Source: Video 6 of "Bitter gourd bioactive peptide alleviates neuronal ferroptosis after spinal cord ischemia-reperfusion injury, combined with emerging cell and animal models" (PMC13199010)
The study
The authors test whether a peptide fraction from bitter gourd (BGBP) affects injury in two models of spinal cord ischemia-reperfusion: rats with a clamped abdominal aorta, and cultured BV-2 cells, a mouse microglial line, given cobalt chloride (CoCl2) as a chemical mimic of hypoxia.

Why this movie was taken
It is one of four live-cell recordings, one per group (control, CoCl2, control + BGBP, CoCl2 + BGBP). By its number in the supplement this is the CoCl2 group without peptide; no label in the frames confirms this. Cells were seeded at 5,000 per well in a 96-well plate, grown for 24 h, treated, then placed in an Incucyte imager. The paper's chosen CoCl2 dose is 60 µM. Single-panel, label-free phase contrast (grey), with no fluorescent marker. Images were taken every 4 h for 24 h; the file has 8 frames, about 7 of them distinct. No clock or scale bar is visible in the first and last frames.

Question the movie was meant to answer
How do the number, coverage and shape of BV-2 cells change over 24 h in CoCl2?

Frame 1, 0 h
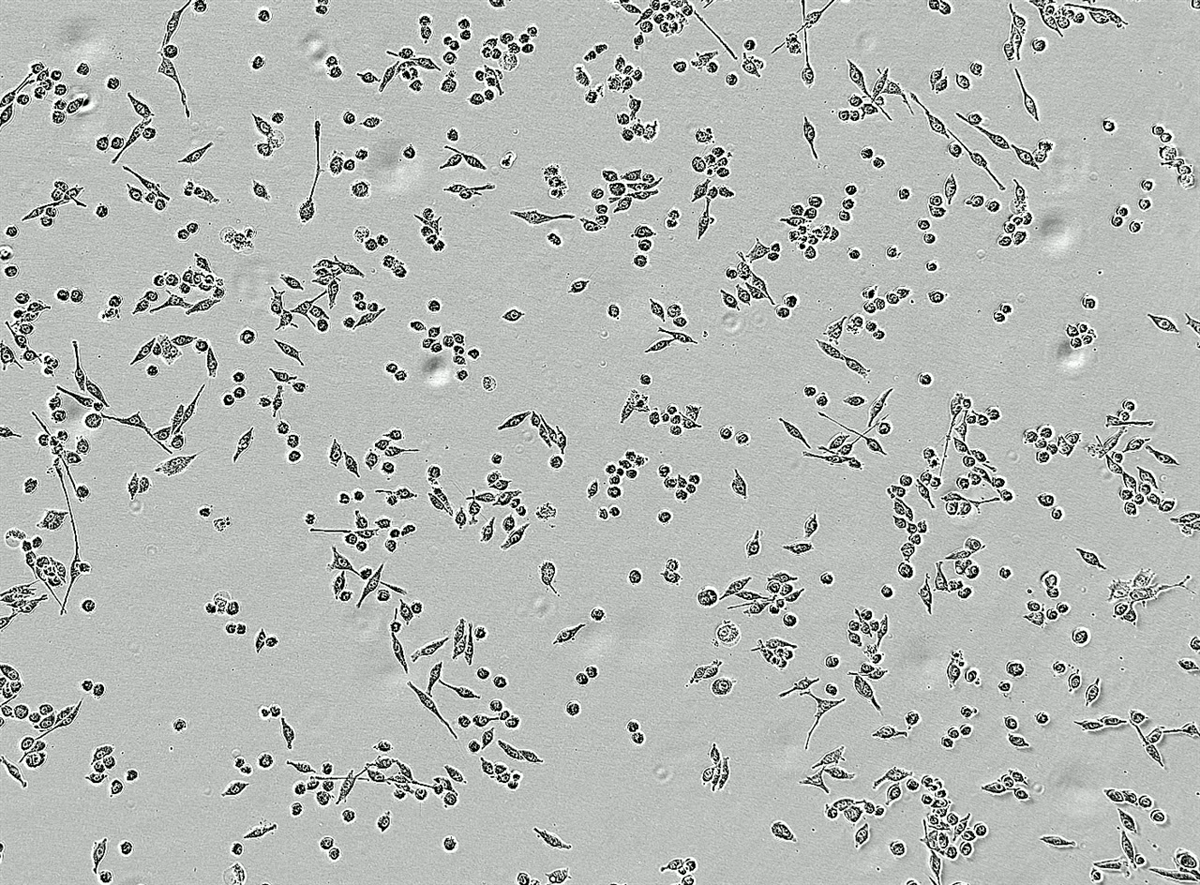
BV-2 cells are immortalised mouse microglia, stand-ins for the resident macrophages of the spinal cord. In culture they divide quickly, crawl, engulf debris and shift between a rounded, loosely attached form and a spindle form gripping the substrate with processes built on actin and microtubules. CoCl2 probes how they cope with a hypoxia-like signal while oxygen remains available. In other work, cobalt impairs the iron-dependent prolyl hydroxylases that mark HIF-1α for destruction, so HIF-1α accumulates and shifts cells toward glycolysis; cobalt also generates reactive oxygen species and, at sufficient dose, can stop division or kill. None of these molecules is visible here; the readout is whether cells multiply, spread, round up or break apart.

At the start, the population is sparse but largely intact. Compact round cells mix with spindle cells, a few extending processes several cell lengths long, and many sit in small groups, probably sisters from divisions after seeding. Wide bare substrate leaves room for growth. A few pale, granular, fragmented bodies look like dying cells or debris, too few to suggest widespread death. Rounding alone cannot be read as cobalt injury, because BV-2 cells are often round in healthy culture and some may be entering mitosis.

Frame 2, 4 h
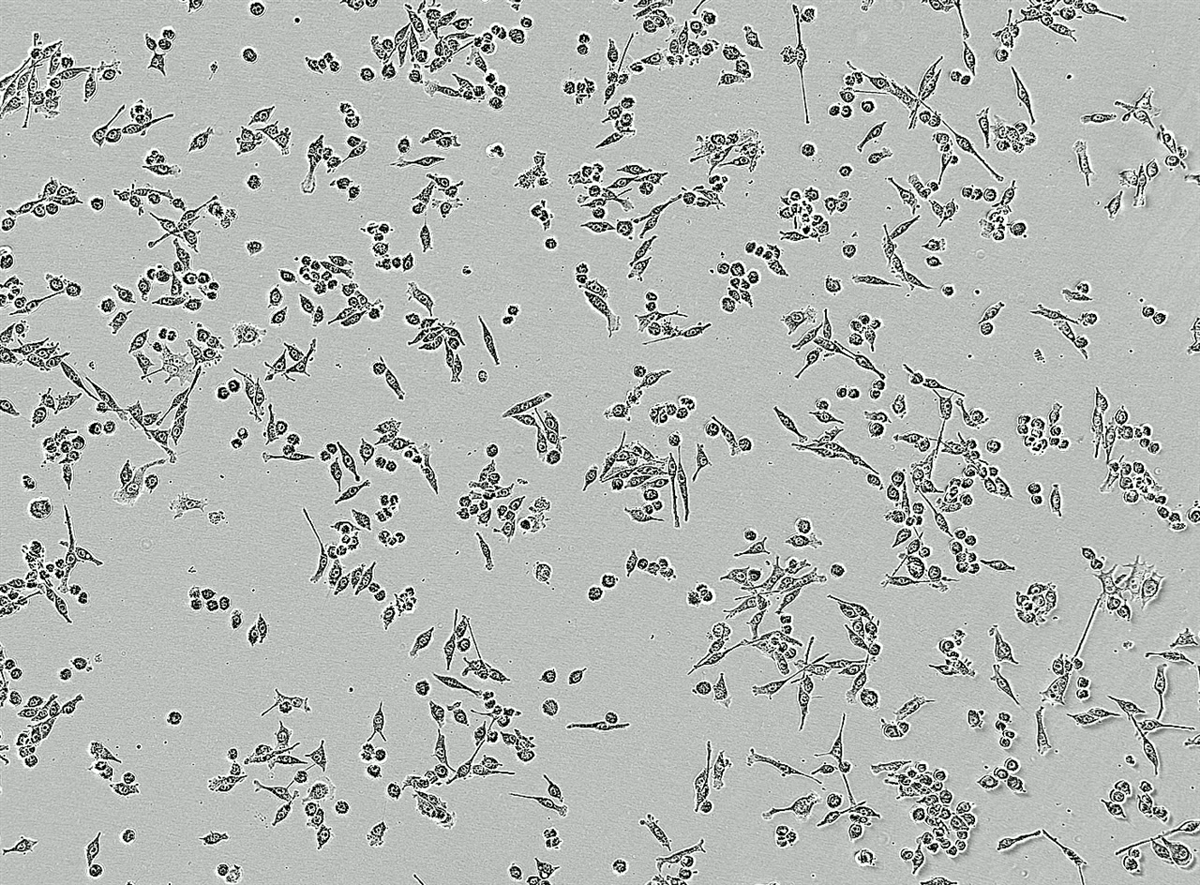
The BV-2 cells are still spreading, moving and probably dividing, so any cobalt injury has not yet stopped growth or caused widespread death. More cells now grip the substrate as spindles or flat, ruffled forms, while groups have become fuller and often tighter. Some of that crowding must be migration, since many cells have changed places, but cell number is also up by roughly a fifth and cover by about a quarter, as expected from a fast-dividing line over four hours. Individual divisions cannot be followed at this interval.

Spreading probably reflects actin-driven protrusion and new adhesions. It could be early microglial activation or simply recovery after dosing and transfer to the imager; without the control, cobalt cannot be credited. In other cells, HIF-1α accumulates within hours of cobalt exposure, so signalling may precede visible damage.

Fragmented bodies remain few, and pale granularity alone is not a sign of death: one such cell within a group, already flat and nucleated at the start, has widened into a broad, many-pointed form with a clear nucleus.

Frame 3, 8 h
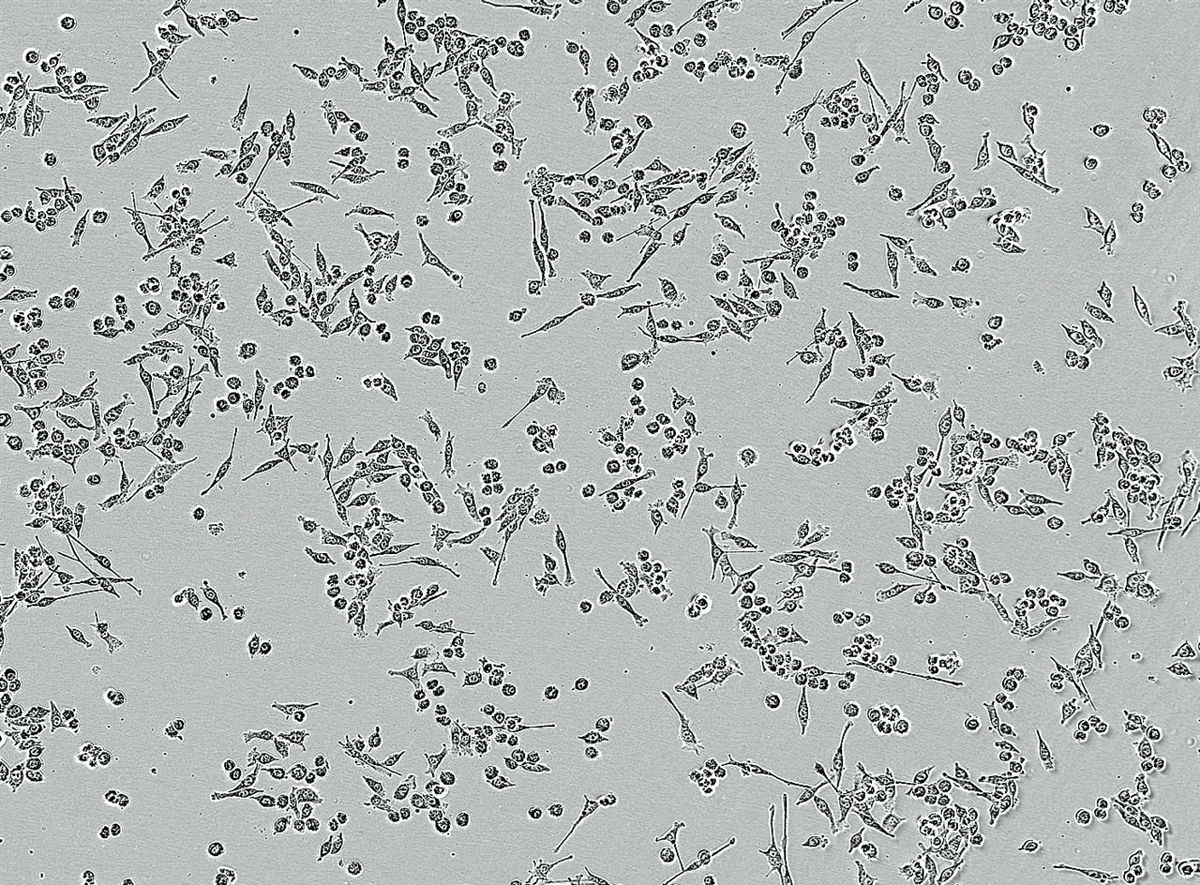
The BV-2 population is still expanding 8 h into the recording, so if this is the cobalt group, the dose has not yet blocked the cell cycle in most cells. Cells are more numerous across most of the field, and several separate groups have grown into larger, looser colonies. Migration redistributes cells, but the gain is broad enough to suggest division; entry from outside the field may add some. Tight pairs and small clusters of round cells fit recent daughters that have not yet spread, though none was seen dividing.

Many other cells are strongly polarised, with long, thin processes reaching out from colonies, probably actin-led extensions stabilised by microtubules. Round and spindle cells still coexist, so there is no wholesale shift toward one activated shape. Fragmented bodies remain scarce; one small granular remnant stays put while its neighbours rearrange, as inert debris would. HIF-1α signalling or oxidative stress could be under way without visible damage, but slower growth cannot be judged without the control.

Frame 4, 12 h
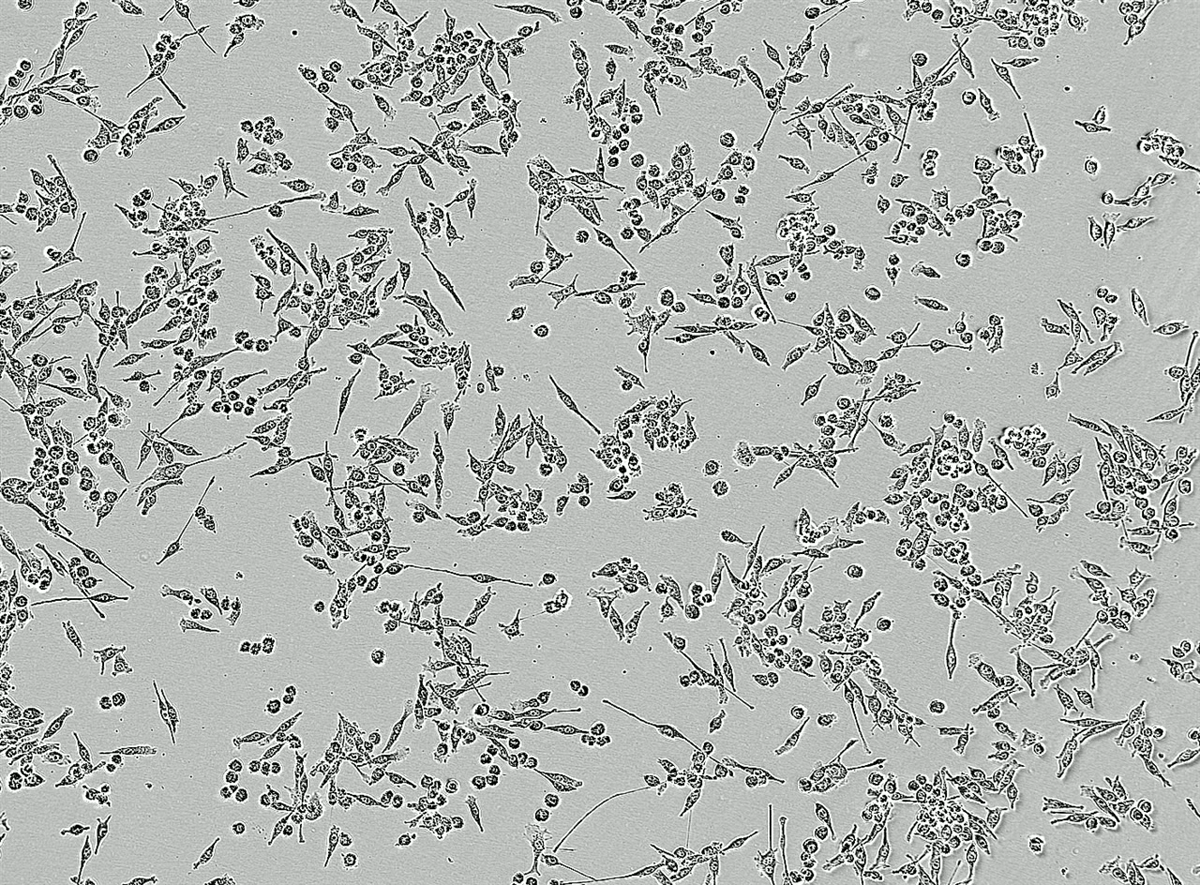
Most BV-2 cells remain viable and the population keeps growing at 12 h, so a cobalt-induced arrest, if one is coming, has not taken hold. Cells are more numerous across much of the field, and colonies that were separate at 8 h now nearly join through bridging spindle cells. The gain is patchy, with wide bare areas persisting, as expected when daughters stay near their parents while some cells migrate.

Where crowding increased most, more cells are spread or spindle-shaped, and one colony now sends out a process several cell lengths long. This probably reflects continued actin- and microtubule-driven extension, perhaps along or toward neighbours; it could be activation, but ordinary growth explains it too. Tight clusters of round cells persist, so the population remains mixed.

Death is still rare. One pale, granular body has disappeared, with cells now at its site; engulfment is possible, but detachment, concealment or recovery would look the same.

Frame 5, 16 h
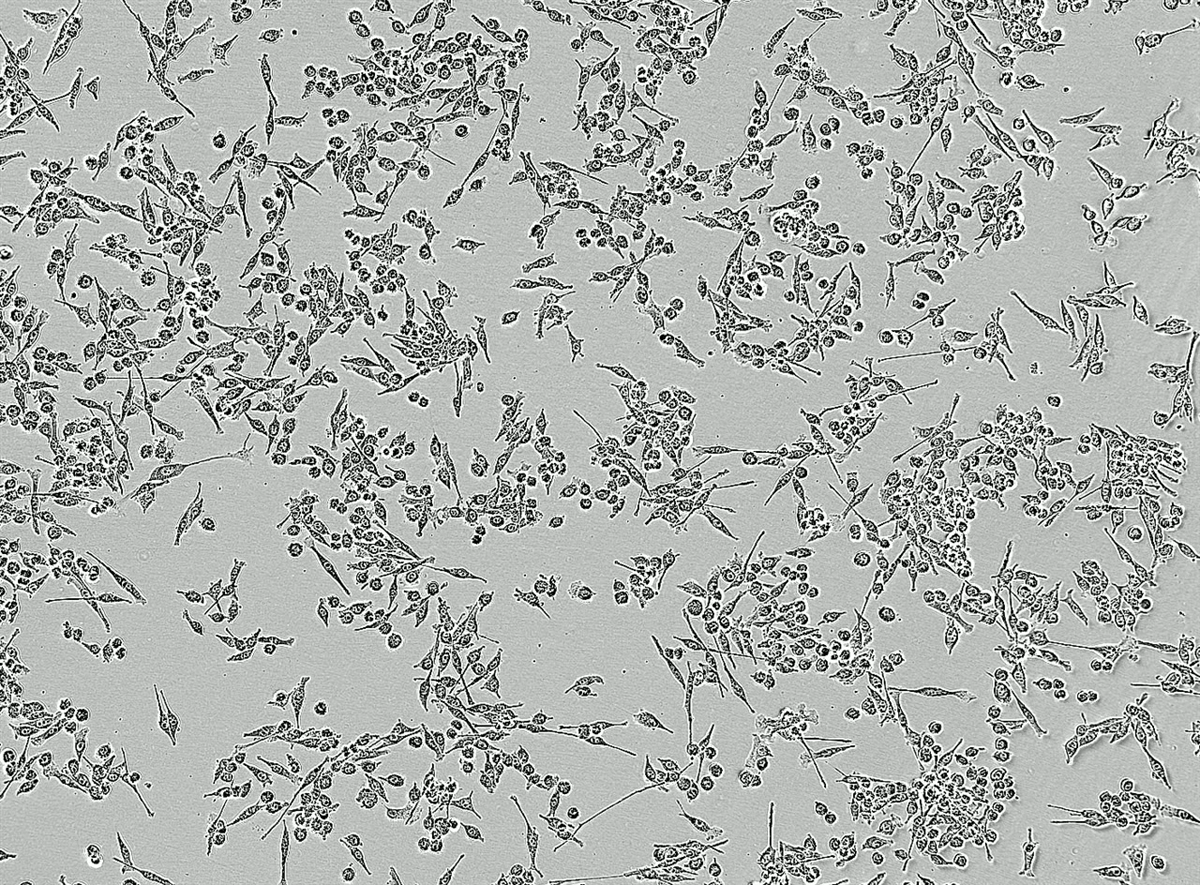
The BV-2 population is still expanding at 16 h, by nearly a fifth in four hours, and its colonies are now linking: in most of the field, groups that were separate at 12 h touch through spindle cells and filled gaps. Several colonies hold more cells than at 12 h, some with phase-bright round cells apparently piled on one another, while wide bare gaps remain and some have lost their scattered cells. Division probably supplies most of the gain. The overall patchiness has hardly changed, as it would if daughters mostly stayed beside their parents, so there is no need to suppose that cobalt has made the cells stickier.

Processes are remodelled at different rates. A long extension from one colony has disappeared, probably by retraction or as its cell moved. Elsewhere, a large spread cell has kept its position and its process, whose tip has splayed into a ruffled, branched end, suggesting local actin protrusion on a stable shaft.

Fragmented bodies remain uncommon, and piled round cells are not proof of death. Any HIF-1α or oxidative response has therefore not become widespread visible injury, though slower growth remains possible.

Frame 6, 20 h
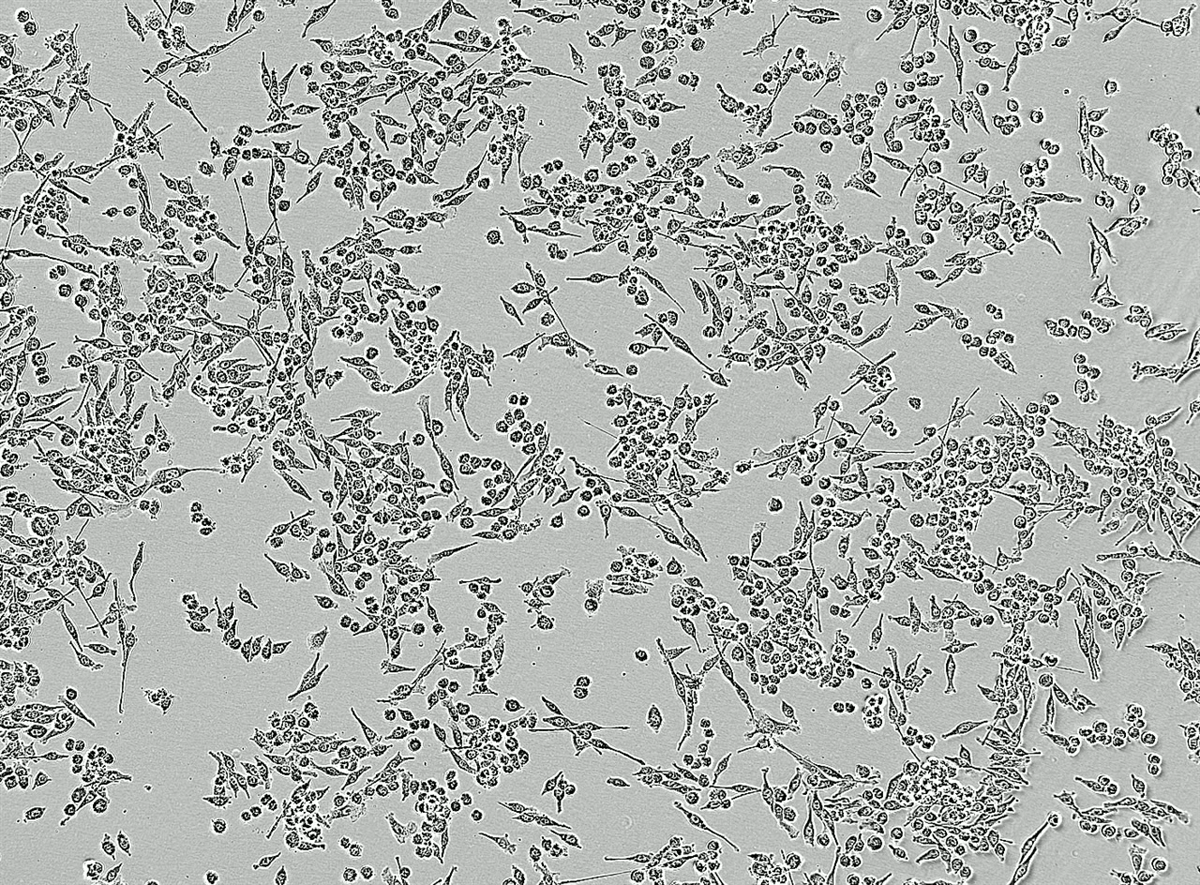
The BV-2 population keeps growing at 20 h, again by about a sixth in four hours, and nearly all its colonies now belong to one connected network of round and spindle cells as gaps between neighbouring groups fill. Division probably supplies much of the gain. In one open patch, two spindle cells lying side by side and a round neighbour have given way to four small round cells; one division would be enough, though migration could produce the same arrangement. Large bare areas persist but fewer regions are nearly empty, so cells are spreading into open substrate as well as crowding together.

The large cell with the long process has held its place for another four hours, and a cluster of small granular cells now sits at the tip. Its anchorage looks stable; whether it drew them there or they migrated in cannot be told.

Pale, granular bodies remain few among many intact cells. If this is the cobalt group, any HIF-1α or oxidative response has still not produced widespread visible death or a halt in growth; partial slowing needs the control.

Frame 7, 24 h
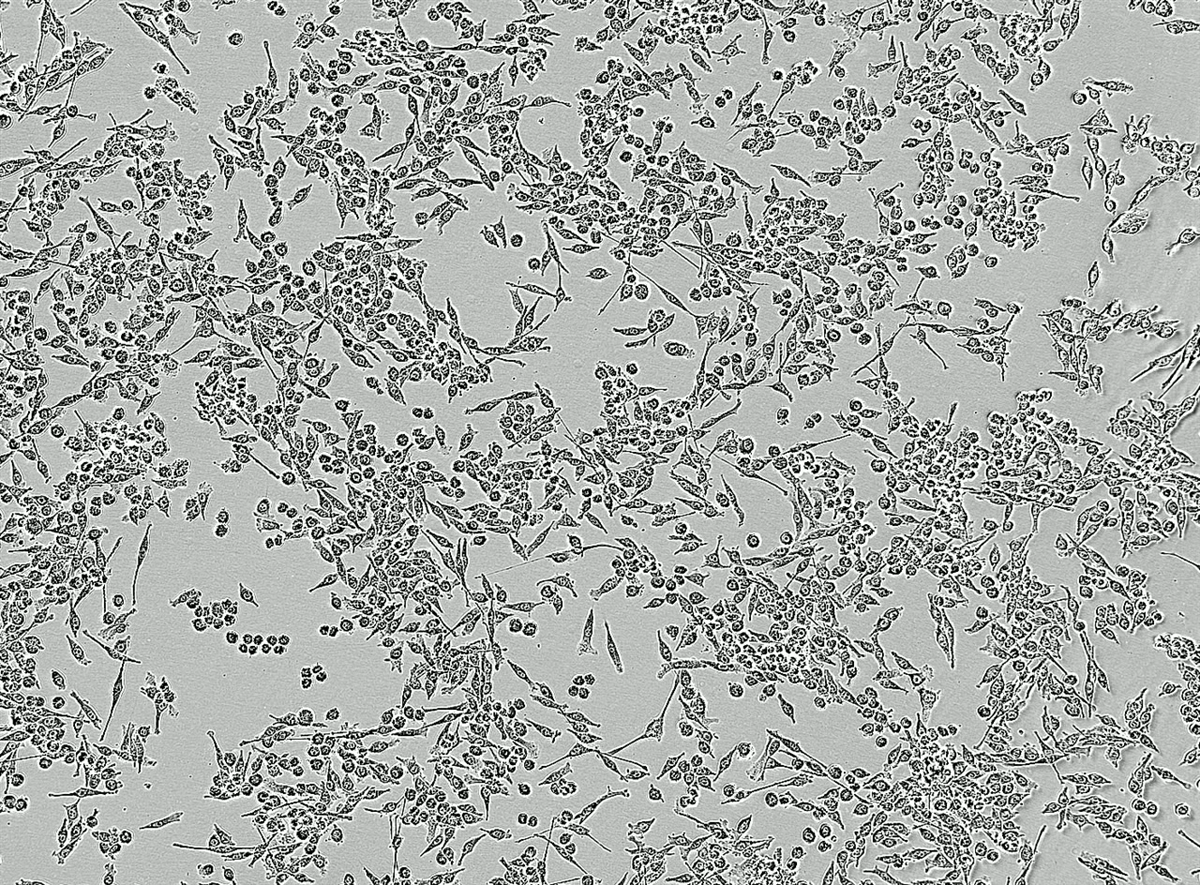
The BV-2 population is still growing at 24 h, by about a sixth since 20 h, and the network of joined colonies is thickening as bare areas shrink. The clearest sign yet of division comes from one open patch: a round cell and four spindle cells in a row have given way to one round cell and eight small ones in four tight pairs, as expected if each spindle rounded up and divided. Nearby, an isolated pair of spindles has become four round cells, while another lone spindle cell has kept its shape and place. Migration cannot be excluded, but would have to deliver matching pairs.

Adhesion is also turning over. The large cell's long process is gone, after at least 8 h, and smaller cells now occupy its place. It may have retracted and moved off, or rounded up to divide.

Round and spindle cells still coexist, and pale, granular bodies remain a minority, some of them flattened and so probably alive. Over 24 h, then, cell number and cover rose without a uniform shape change or visible mass death. If this is the CoCl2 group, any HIF-1α or oxidative response was sublethal for most cells; slowed division, metabolic stress or inflammatory activation could still be present, and need the control or molecular assays.

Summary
BV-2 microglia grow by dividing and crawling, switching between a loosely attached round form and a spindle form that grips the substrate; in other live recordings they shuttle constantly between the two (PMC7768282). In this line cobalt chloride at 250 µM induces HIF-1α by 8 h and lowers survival at 24 h (PMC7175216), so it can mimic part of hypoxia and, at sufficient dose, kill. Here the population expanded throughout.

At 0 h, round and spindle cells sat singly or in small groups. By 4–8 h more cells had spread and groups had grown into looser colonies, some with long processes. At 12 h spindle cells bridged neighbouring colonies; by 16 h most were touching, and round cells seemed to pile up within dense ones. By 20 h nearly all belonged to one branching network, which thickened to 24 h as bare areas shrank. Division probably supplied most of the gain, while migration spread the cells. Long processes came and went, so adhesion kept turning over. Fragmented bodies remained a minority. If this is the CoCl2 group, any hypoxia-like or oxidative response was sublethal for most cells. That would fit a 60 µM dose, well below the 300 µM that halved BV-2 viability at 24 h in another study (PMC7204316).

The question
Within this field, BV-2 number rose about 2.7- to 2.9-fold between 0 and 24 h, and cover from about a quarter to nearly two thirds of the field. Number grew by roughly 16–26% in every 4 h interval, equivalent to doubling about every 15–17 h, without visible arrest or mass detachment. Shape did not shift uniformly: spread and spindle cells increased with crowding, but round cells stayed common and fragmented ones scarce.

The movie answers the descriptive question fairly clearly but the biological one only partly. Nothing here can be credited to cobalt. The group is unlabelled, and the file numbered as the untreated control shows a rat behavioural test instead, so the numbering may be offset and this could itself be the control. Two companion recordings of the same kind, with group identity equally uncertain, grew about 2.2- to 2.6-fold from denser starts, so this well shows no obvious slowing; one field per group cannot settle it. Four-hour intervals miss individual divisions and deaths.

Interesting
1. Shape may follow the cell cycle as well as activation. In one open patch, four spindle cells at 20 h were replaced by four tight pairs of small round cells at 24 h, as expected if each rounded up and divided, while their round neighbour stayed single. Confidence is fairly high for division, though migration is not excluded. Imaging every 5–10 minutes with a cell-cycle reporter would test it.

2. Colonies merge, yet the cells do not become more clumped. Patchiness in cell number fell by roughly two thirds over 24 h, whereas daughters simply staying beside their parents would have kept it high; it remained above random scatter. So dispersal and local growth together seem to build the network, without any need for attraction. The trend is fairly clear, though piled cells are probably undercounted. Lineage tracking, compared with control wells, would separate crawling from adhesion.

3. Processes several cell lengths long are temporary: one colony's extension seen at 12 h was gone by 16 h, while one on a large spread cell lasted from 12 to 20 h and was gone by 24 h. They could explore, guide migration or be left trailing by moving cells. The turnover is fairly certain, the function a guess. Live actin and microtubule labels with faster imaging would show how they form and end.

